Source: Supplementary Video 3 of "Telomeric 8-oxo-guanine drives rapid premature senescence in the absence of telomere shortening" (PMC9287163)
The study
The authors use a light-activated tool to make the oxidised base 8-oxo-guanine only at telomeres in cultured non-cancer human cells, and test how the cells respond. A telomere-binding fusion protein (FAP-mCerulean-TRF1) binds a dye (MG2I) that makes singlet oxygen under 660 nm light.

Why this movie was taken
It is one of several live recordings made to follow nuclei and chromatin over time. The cells are hTERT-expressing human BJ fibroblasts with FAP-TRF1, given 5 min of dye plus light (the damaging treatment). Histone H2B tagged with a red fluorescent protein (mCherry in the methods, RFP in the main text) marks chromatin. Left panel: DIC (cell outlines) merged with red; right panel: red alone, same field. 20x objective, one image every 4 min according to the methods; no clock is printed, and many file frames are repeats. The text places this imaging around 24 h after treatment, but the exact start is unclear. Scale bar 100 µm.

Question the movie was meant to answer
How do the nucleus and its chromatin look and behave over time in a treated cell, and does the cell divide during the recording?

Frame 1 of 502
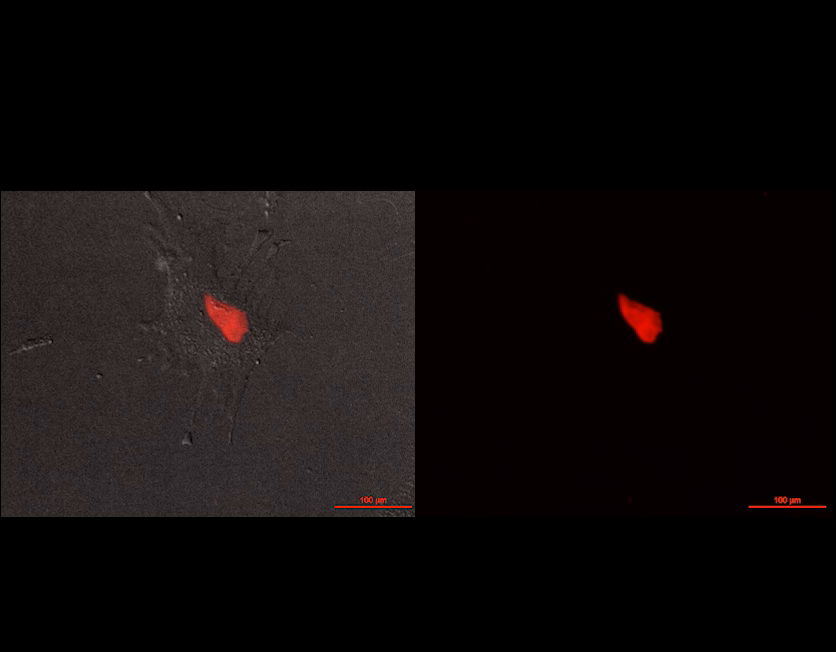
This is a single human BJ fibroblast kept proliferative by telomerase (hTERT), whose chromosome ends are normally capped by shelterin, including TRF1, so they are not read as broken DNA. The experiment uses TRF1 to bring the singlet-oxygen source to those ends. Guanine-rich telomeric repeats oxidise readily to 8-oxo-guanine, which base excision repair usually removes. If the lesions disturb telomere replication, the resulting damage signal could act through p53 and p21 to halt the cycle; alternatively, the cell could enter mitosis with faulty chromosomes. H2B, a core histone, lets us follow either outcome: chromosome condensation and segregation, or a persistent interphase nucleus.

At this moment the cell is in interphase. It remains flat and attached, with long thin processes and granular cytoplasm around the nucleus, and H2B fills one continuous nucleus without condensed chromosomes or a metaphase plate. That nucleus is abnormal in form: angular, drawn to a taper at one end, with a dimmer, perhaps folded margin. By the printed bar it is about 75 µm long, but a bar of the same length in a companion recording makes a metaphase plate about 40 µm long, which is implausible, so absolute sizes here are probably too large and only ratios are safe. In that recording two other treated cells' interphase nuclei reach about 50 and 65 µm by the bar, so this one is large but not several times typical. Its size and the cell's spreading would fit senescence or a failed earlier division with extra DNA, but one frame cannot show arrest, ploidy or whether the treatment caused this.

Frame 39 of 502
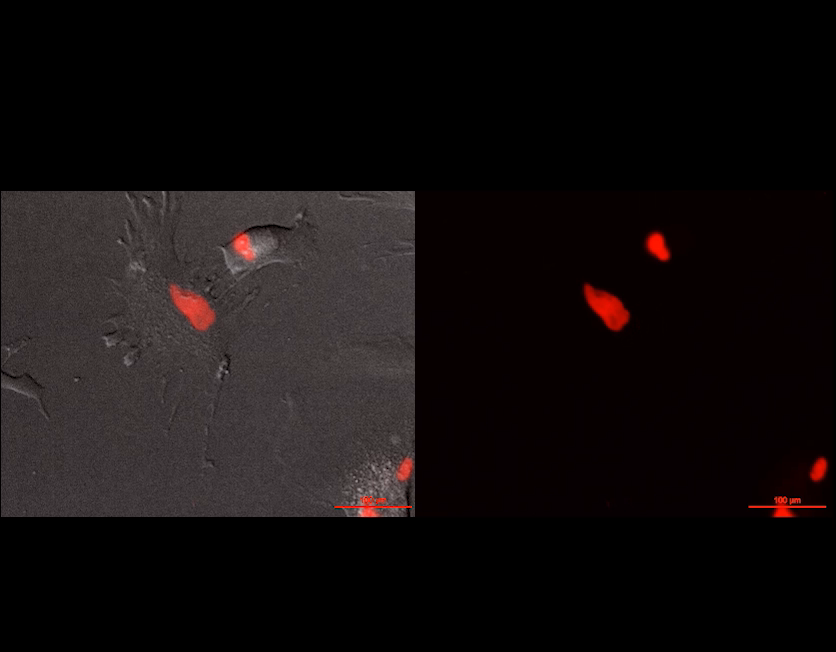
The large fibroblast stays in interphase and attached. Its H2B-filled nucleus remains one body with the same tapered end, and the dimmer patch near its margin persists through most of the interval, so it looks more like a stable fold than condensing chromosomes. The cytoplasm is still active: edge protrusions ruffle and tails shift, which probably reflects continuing actin remodelling and adhesion turnover. This fits a cell that is alive but not progressing to mitosis, though the interval is too short to call it arrest.

Other fibroblasts migrate into view. One, thick and compact, stops beside the large cell's processes and carries a smaller, brighter, two-lobed nucleus. Its lobes could be one misshapen nucleus or two overlapping ones, and its brightness may reflect more compact, thicker chromatin or higher H2B expression.

The neighbours are a fairer ruler than the bar: the large nucleus is about 1.7 times as long as the compact cell's (roughly 75 against 43 µm by the bar) and has a bit more than twice its projected area.

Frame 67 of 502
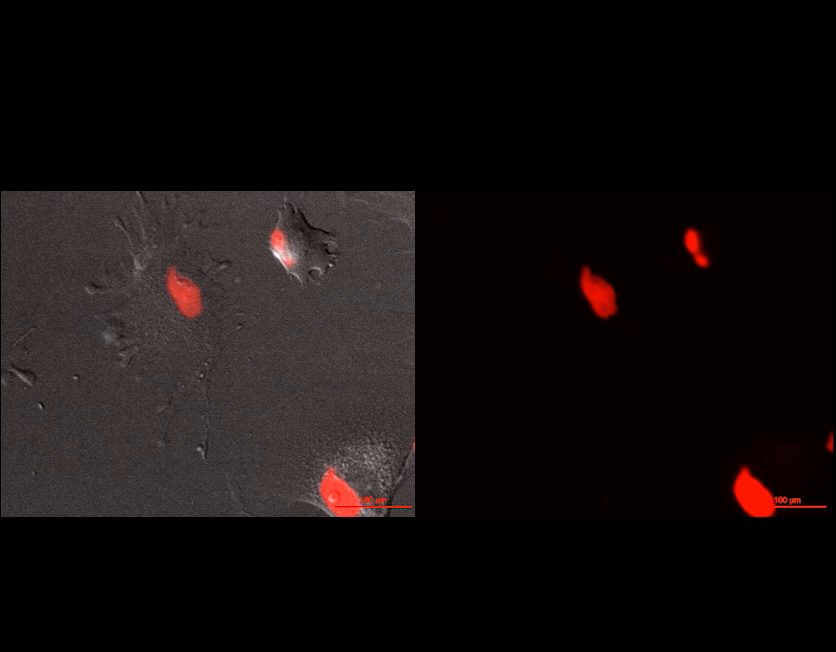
The large fibroblast remains in interphase: its nucleus is still a single body with the same taper, now slightly realigned and shifted about 20 µm within a cell that stays spread and keeps ruffling. Actin and microtubule forces acting on the nuclear envelope probably cause this. With no condensation or rounding up, it shows no sign of entering mitosis.

The compact neighbour contracts, pushes out rounded, bleb-like bulges away from its nucleus, then spreads a thin sheet again, ending farther from the large cell. As it flattens, its H2B mass resolves into two unequal lobes joined by a narrow waist. This is not a division: no metaphase plate came first and the cell body has not cleaved. A constricted nucleus, or two touching nuclei, fits better than a cell merely overlapping another.

A third fibroblast moving into view has a bright nucleus also roughly 70 µm long, so my "twice its neighbours" does not hold for every cell here.

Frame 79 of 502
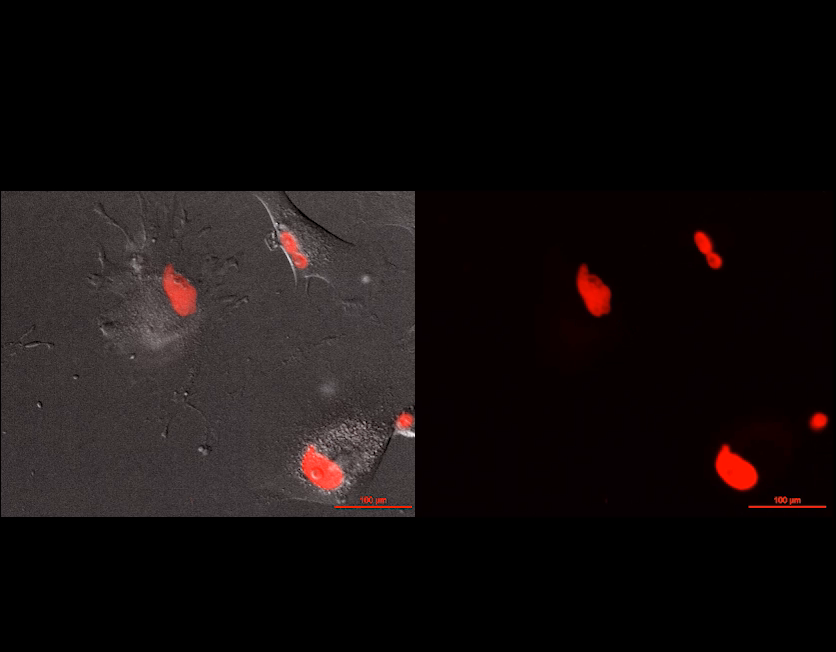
The large fibroblast is still in interphase, but its cytoplasm is being redistributed: a thicker, granular mound gathers beside the nucleus while fine protrusions stay anchored at the periphery. Actomyosin contraction pulling organelles inward would explain this. Its nucleus remains one tapered, folded body without condensing.

The compact neighbour now spreads a broad, thin sheet away from its nucleus, as a migrating fibroblast does. The waist between its two H2B lobes sharpens as it flattens, and the smaller lobe shows a dark centre, perhaps a nucleolus or a thin spot. Both lobes stay in one undivided cell, so this still does not look like mitosis.

As the third fibroblast moves fully into view, its large nucleus shows a round H2B-poor spot, probably a nucleolus, which fits interphase. Its pointed end becomes a small knob, possibly a bulge at a weak part of the lamina. A smaller cell at its edge has a compact, round nucleus; without visible chromosomes, I cannot tell simple rounding from early mitosis or death.

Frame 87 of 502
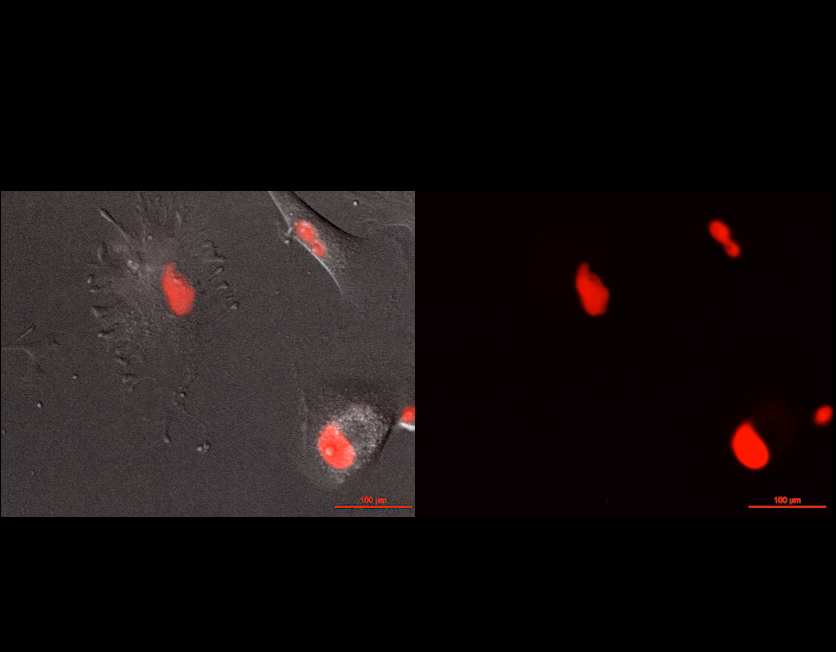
The third fibroblast pulls in its body while remaining in interphase: its granular cytoplasm gathers into a more compact mound with only a thin skirt around it, and its nucleus turns and moves about 30 µm, partly in a late, quick step. Actomyosin contraction probably drives both. The knob at the nuclear tip blends into a broad taper, so it behaves more like a deformable bulge than a separate micronucleus, although softer focus also blurs it. The nucleolus-like spot fades in the H2B view but remains in the merged view, so its fading is not evidence of condensation.

The large fibroblast does the reverse. Its granular mound spreads out again and a fringe of small protrusions extends around its edge, which makes the earlier gathering reversible contraction rather than mitotic rounding. Its nucleus stays single and tapered.

The compact neighbour elongates with both H2B lobes still joined. The small cell's nucleus becomes slightly oval without splitting. No cell divides here.

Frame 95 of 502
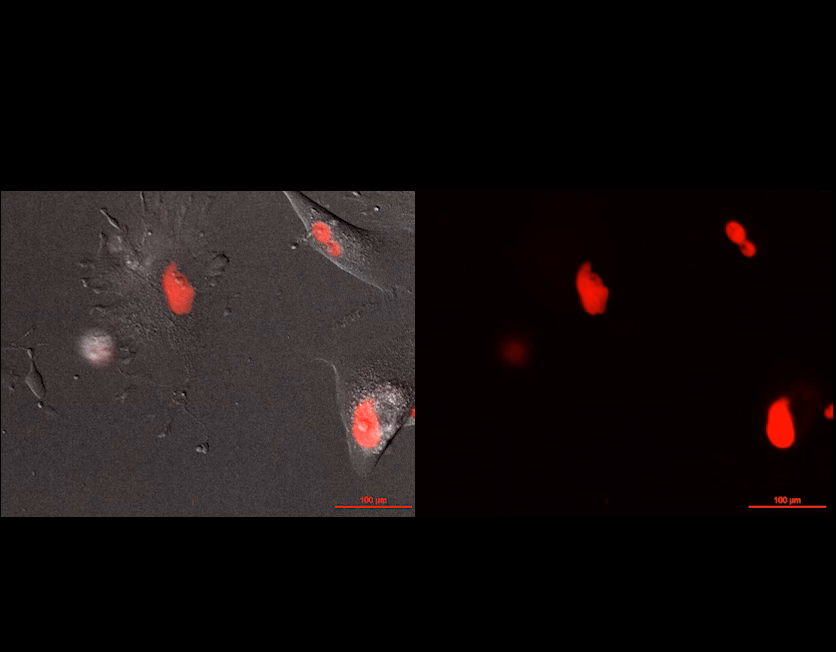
The third fibroblast is now migrating. Its rounded skirt is replaced by a sheet drawn to a point behind it, and its nucleus travels about 50 µm while turning and narrowing. The earlier gathering therefore looks like preparation for polarised movement, not mitotic rounding; adhesions probably release at the rear while actomyosin squeezes the nucleus forward. The small compact cell moves largely out of view, its fate unresolved.

A rounded cell with dim, blurred H2B signal arrives abruptly beside the large fibroblast. It probably drifted in above the focal plane, loosely attached or detached. It could be dying or mitotic, but it is not a daughter of the large cell, whose single interphase nucleus is unchanged while its fringe partly withdraws.

As the compact neighbour spreads, its two H2B lobes become rounder and their junction narrows, making two touching nuclei more plausible, though a thin chromatin bridge remains possible. No division is visible.

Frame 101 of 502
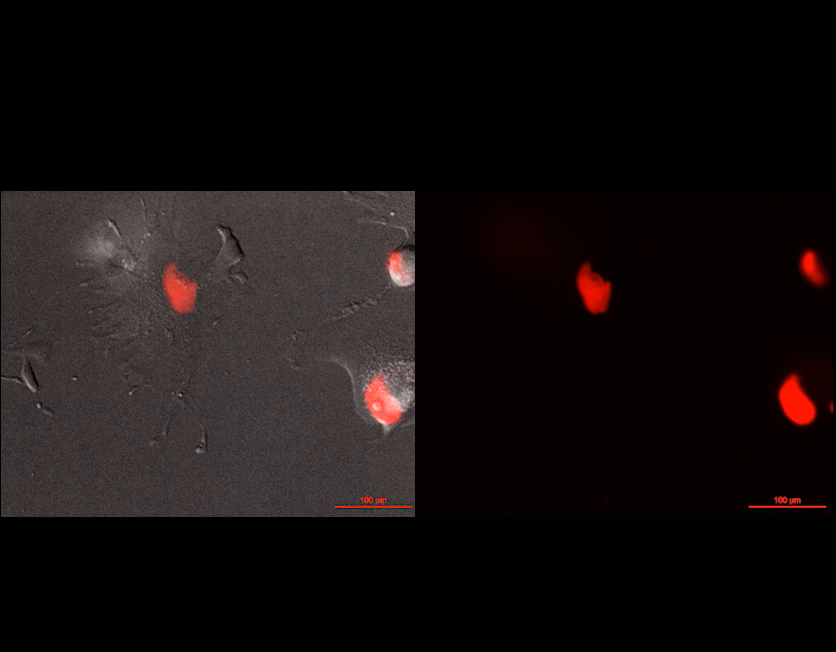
The compact neighbour abruptly gives up its spread sheet and rounds into a thick body, its nucleus carried about 100 µm away from the large cell. Adhesions probably released while actomyosin contracted, recoiling the cell toward its remaining attachments. Its two H2B lobes now overlap and one blurs, probably lifted out of focus as the cell thickens. With no metaphase plate, and an earlier contraction that reversed, this is more likely another contraction cycle than mitosis.

The third fibroblast draws in its pointed rear by about 50 µm, and its nucleus follows the cell body while bending. This supports the rear release proposed earlier.

The rounded cell jumps across the field between images, too far to have crawled, so it is probably suspended in the medium. The blurred haze now over the large fibroblast may be the same cell or another, and its fate cannot be read.

The large fibroblast raises a thicker ruffle at its edge, but its single interphase nucleus barely changes.

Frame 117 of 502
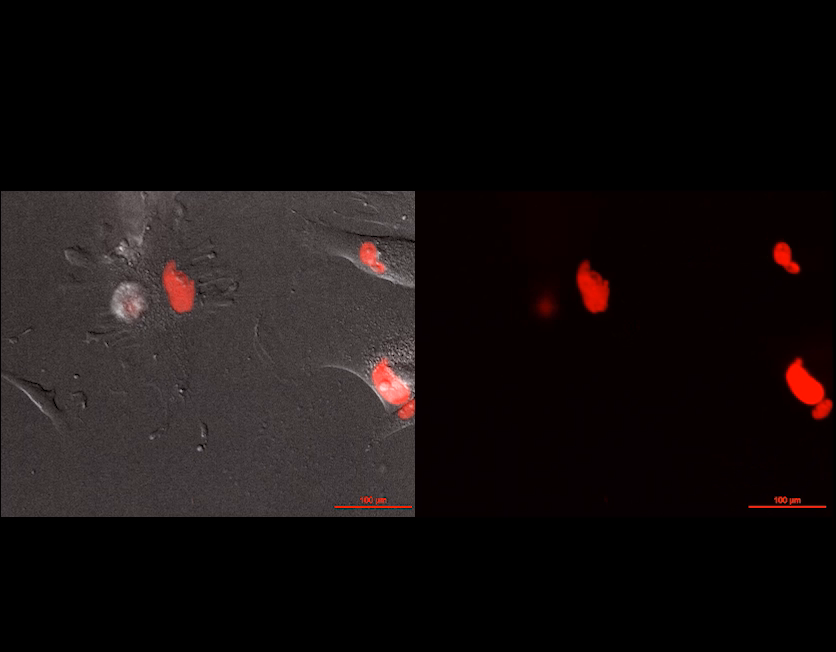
The compact neighbour completes another contraction cycle rather than entering mitosis. It flattens from its rounded state and sends a long process back toward the large fibroblast, probably as new adhesions let actin-driven protrusion outpace contraction, and its nucleus follows by roughly 35 µm. As it thins, the same two unequal H2B lobes return to focus with their narrow waist, so the earlier blur came from cell thickness and not chromosome condensation. Whether the lobes are connected remains unclear.

The large fibroblast extends finger-like ruffles around its interphase nucleus, and that nucleus now carries one short H2B-labelled knob on its far margin, just beyond the H2B-poor patch. It is joined to the nucleus, so it may be the start of a small nuclear bleb.

The third fibroblast's nucleus moves little, but the knob at its tip remains, supporting a deformable bulge. A smaller oval nucleus comes to lie against its other end. This is the small edge cell, whose nuclear rim never quite left the view; it moves back in whole, so it has neither died nor divided and is not a fragment of the large nucleus.

The rounded cell comes and goes, then stays beside the large fibroblast, perhaps settling or loosely tethered, with its H2B still blurred.

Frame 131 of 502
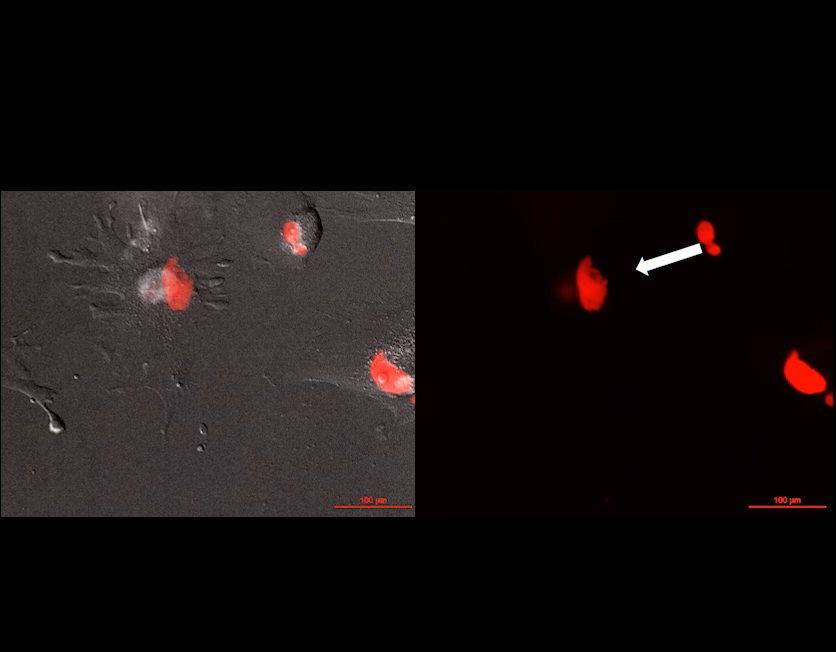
The compact neighbour crawls, then recoils, repeating its contraction cycle while heading back toward the large fibroblast. Its nucleus leads with a sheet trailing behind. The sheet's rear edge then draws in abruptly and the cell rounds up, carrying the nucleus about 100 µm overall. Rear adhesions probably gave way under actomyosin tension. The two H2B lobes briefly merge in outline, then show their waist again, so neither this rounding nor the earlier ones led to mitosis.

The large fibroblast, apparently the cell the authors' arrow picks out, lengthens its radial finger-like protrusions, but its nucleus stays single and uncondensed. The rounded cell now shifts gradually, by about 30 µm, until it overlaps that nucleus. This favours loose attachment to the large cell over free floating; its H2B stays dim and blurred, so its state is unresolved.

The third fibroblast's nucleus bends and turns with its knob still attached. The smaller nucleus beside it moves away and almost out of view, supporting a separate cell.

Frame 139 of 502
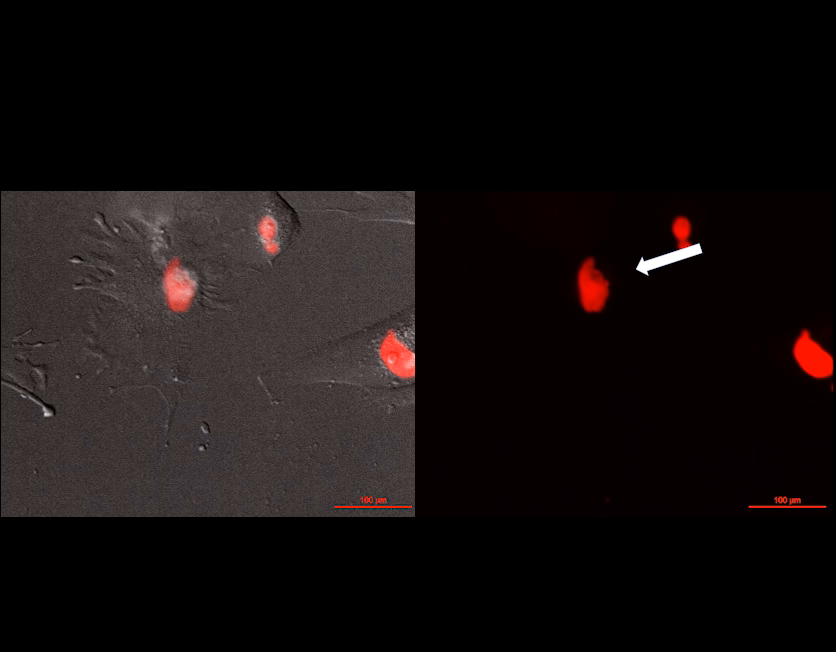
The large fibroblast stays in interphase: its nucleus holds its place, taper and single outline without condensing, while the finger-like protrusions around it are remodelled and those on one side shorten. The granular mass beside that nucleus slides about 40 µm until it lies over it, and the blurred H2B patch travels with it and then disappears against the brighter nucleus. This fits the loosely attached rounded cell being carried or crawling across the large cell's surface, though some of the granularity may be the large cell's own organelles. It also means the dimmer nuclear margin is hard to read.

The compact neighbour glides about 30 µm toward the large cell, its nucleus leading and its sheet trailing. Its two lobes swing into line but stay joined at the waist, so they move as one unit.

The third fibroblast broadens its pointed rear into a wide thin sheet as its nucleus, knob still attached, shifts out of view. No cell divides.

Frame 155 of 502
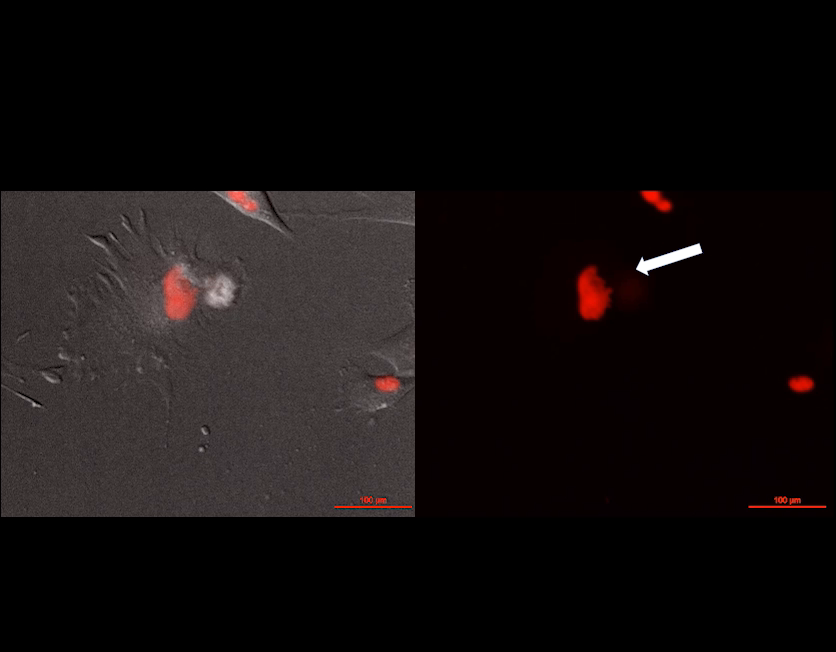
The large fibroblast remains in interphase, its nucleus single, uncondensed and nearly fixed in place, but its margin is becoming more irregular. Where there was one short H2B-labelled knob there are now a few, on the side the authors' arrow faces and beside the H2B-poor patch. All stay joined to the nucleus, so they look like small nuclear blebs or folds rather than a micronucleus. In other cells blebs hold less DNA than the nuclear body (PMC11883270), so the H2B-poor patch could be a bleb seen face-on, though a fold or nucleolus would also look dim.

The round granular body slides about 50 µm off the nucleus to this same side, its dim, blurred H2B patch with it. This strengthens the case for a separate rounded cell on the large cell's surface, although it still cannot be called dying or mitotic. Its departure also shows that the irregular margin is the nucleus's own.

The compact neighbour glides up to the large cell's edge, pauses, then elongates into a spindle and moves away, with its joined lobes still undivided. Contact inhibition of locomotion could explain the reversal, but so could another release of adhesions.

The third fibroblast withdraws its rear sheet and leaves the view. The small cell, its oval nucleus intact, stays behind, thinly spread. No cell divides.

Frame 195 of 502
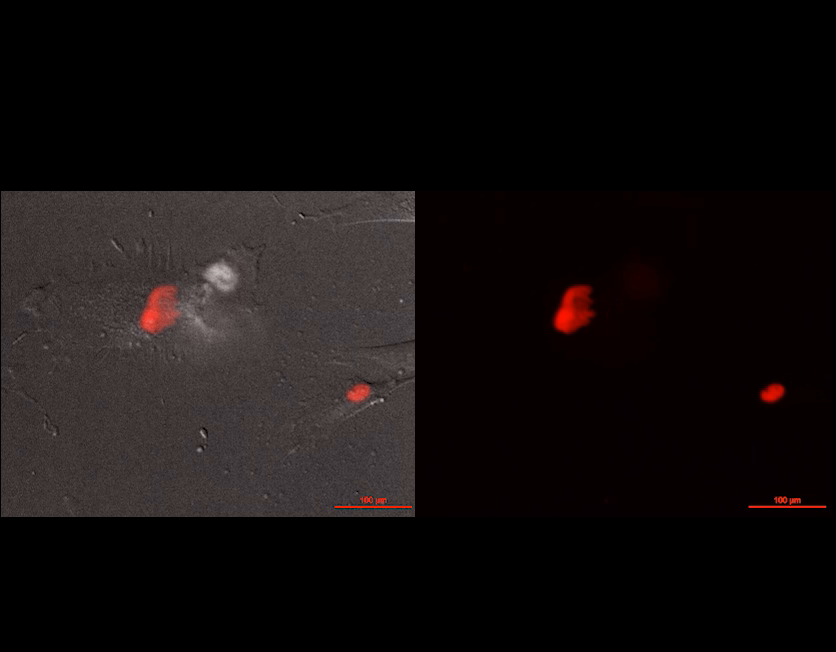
The large fibroblast remains in interphase while its nucleus shifts about 30 µm, tilts, and keeps a ragged, budding margin. Three or four short H2B-labelled protrusions now stand out there, facing the authors' arrow while it is shown; none separates. They border an H2B-poor zone that travels with the nucleus and holds roughly 60% of the H2B signal typical of the rest. That fits a bleb with thinned chromatin, but a large nucleolus or a dent in the envelope would look similar. The cell is probably redistributing its adhesions as well: a thin sheet spreads beyond the rounded cell, some older finger-like protrusions flatten, and cytoskeletal forces reposition the nucleus. At the end the tip opposite the taper brightens, but softer focus means this could be local thickening rather than chromatin compaction.

The rounded cell keeps station beside the nucleus, the gap widening as the nucleus moves off, its dim H2B patch with it. A cluster of granules lies between the two, against the budding margin. It could be a tether, but it looks more like the large cell's own organelles. The rounded cell's fate stays unresolved.

The compact neighbour leaves the view, still undivided. The cell with the oval nucleus elongates, its nucleus moving roughly 40 µm inward as it migrates. No cell divides in view.

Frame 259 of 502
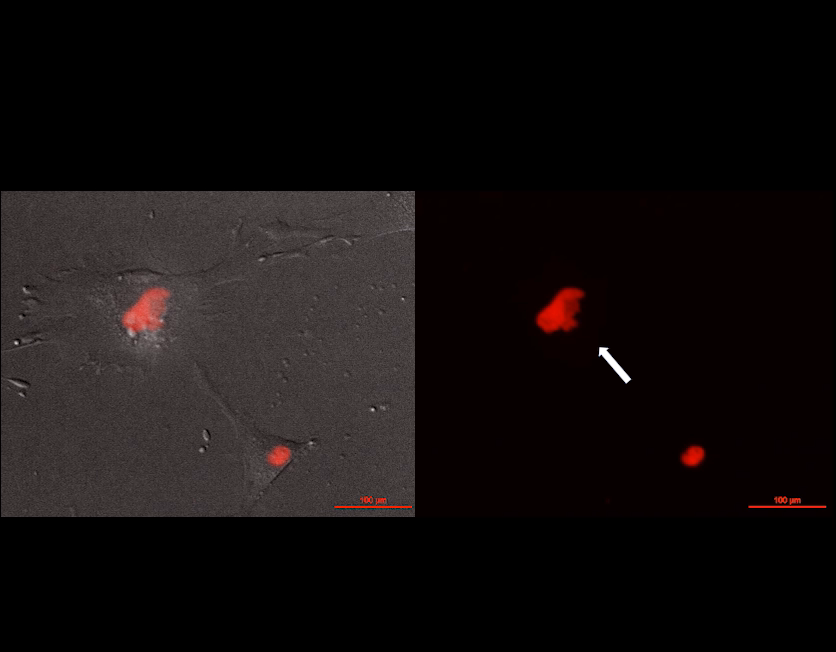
The large fibroblast's nucleus is budding at its already ragged margin while staying in interphase. A finger of H2B-labelled chromatin extends from that margin, where the authors' second arrow points. It becomes beaded, curls back to enclose a dark gap, then broadens into the nuclear outline again. It lasts about ten images, roughly 40–50 min if they are 4–5 min apart. The beads look joined throughout, so a lobe or bud still continuous with the nucleus fits better than a micronucleus or condensing chromosomes, though very thin necks could not be resolved. Granular cytoplasm slides from beside the nucleus to this margin as the finger appears, so organelles and cytoskeleton gathering there may be indenting the envelope. Lamin B1 falls in other senescent cells (PMC5850099) and its loss could make the envelope pliable, but no lamina marker is shown.

The rounded cell disappears early, between one image and the next, as a loosely held body would. The granule cluster next to the nucleus stays, so that cluster belongs to the large cell and was not a part of, or a firm tether to, the rounded one. Late on, a dim, blurred H2B haze passes near the nucleus for one image, probably another floating cell.

The smaller cell migrates roughly 130 µm, then extends a long process toward the large cell, its nucleus indented but undivided. No cell divides.

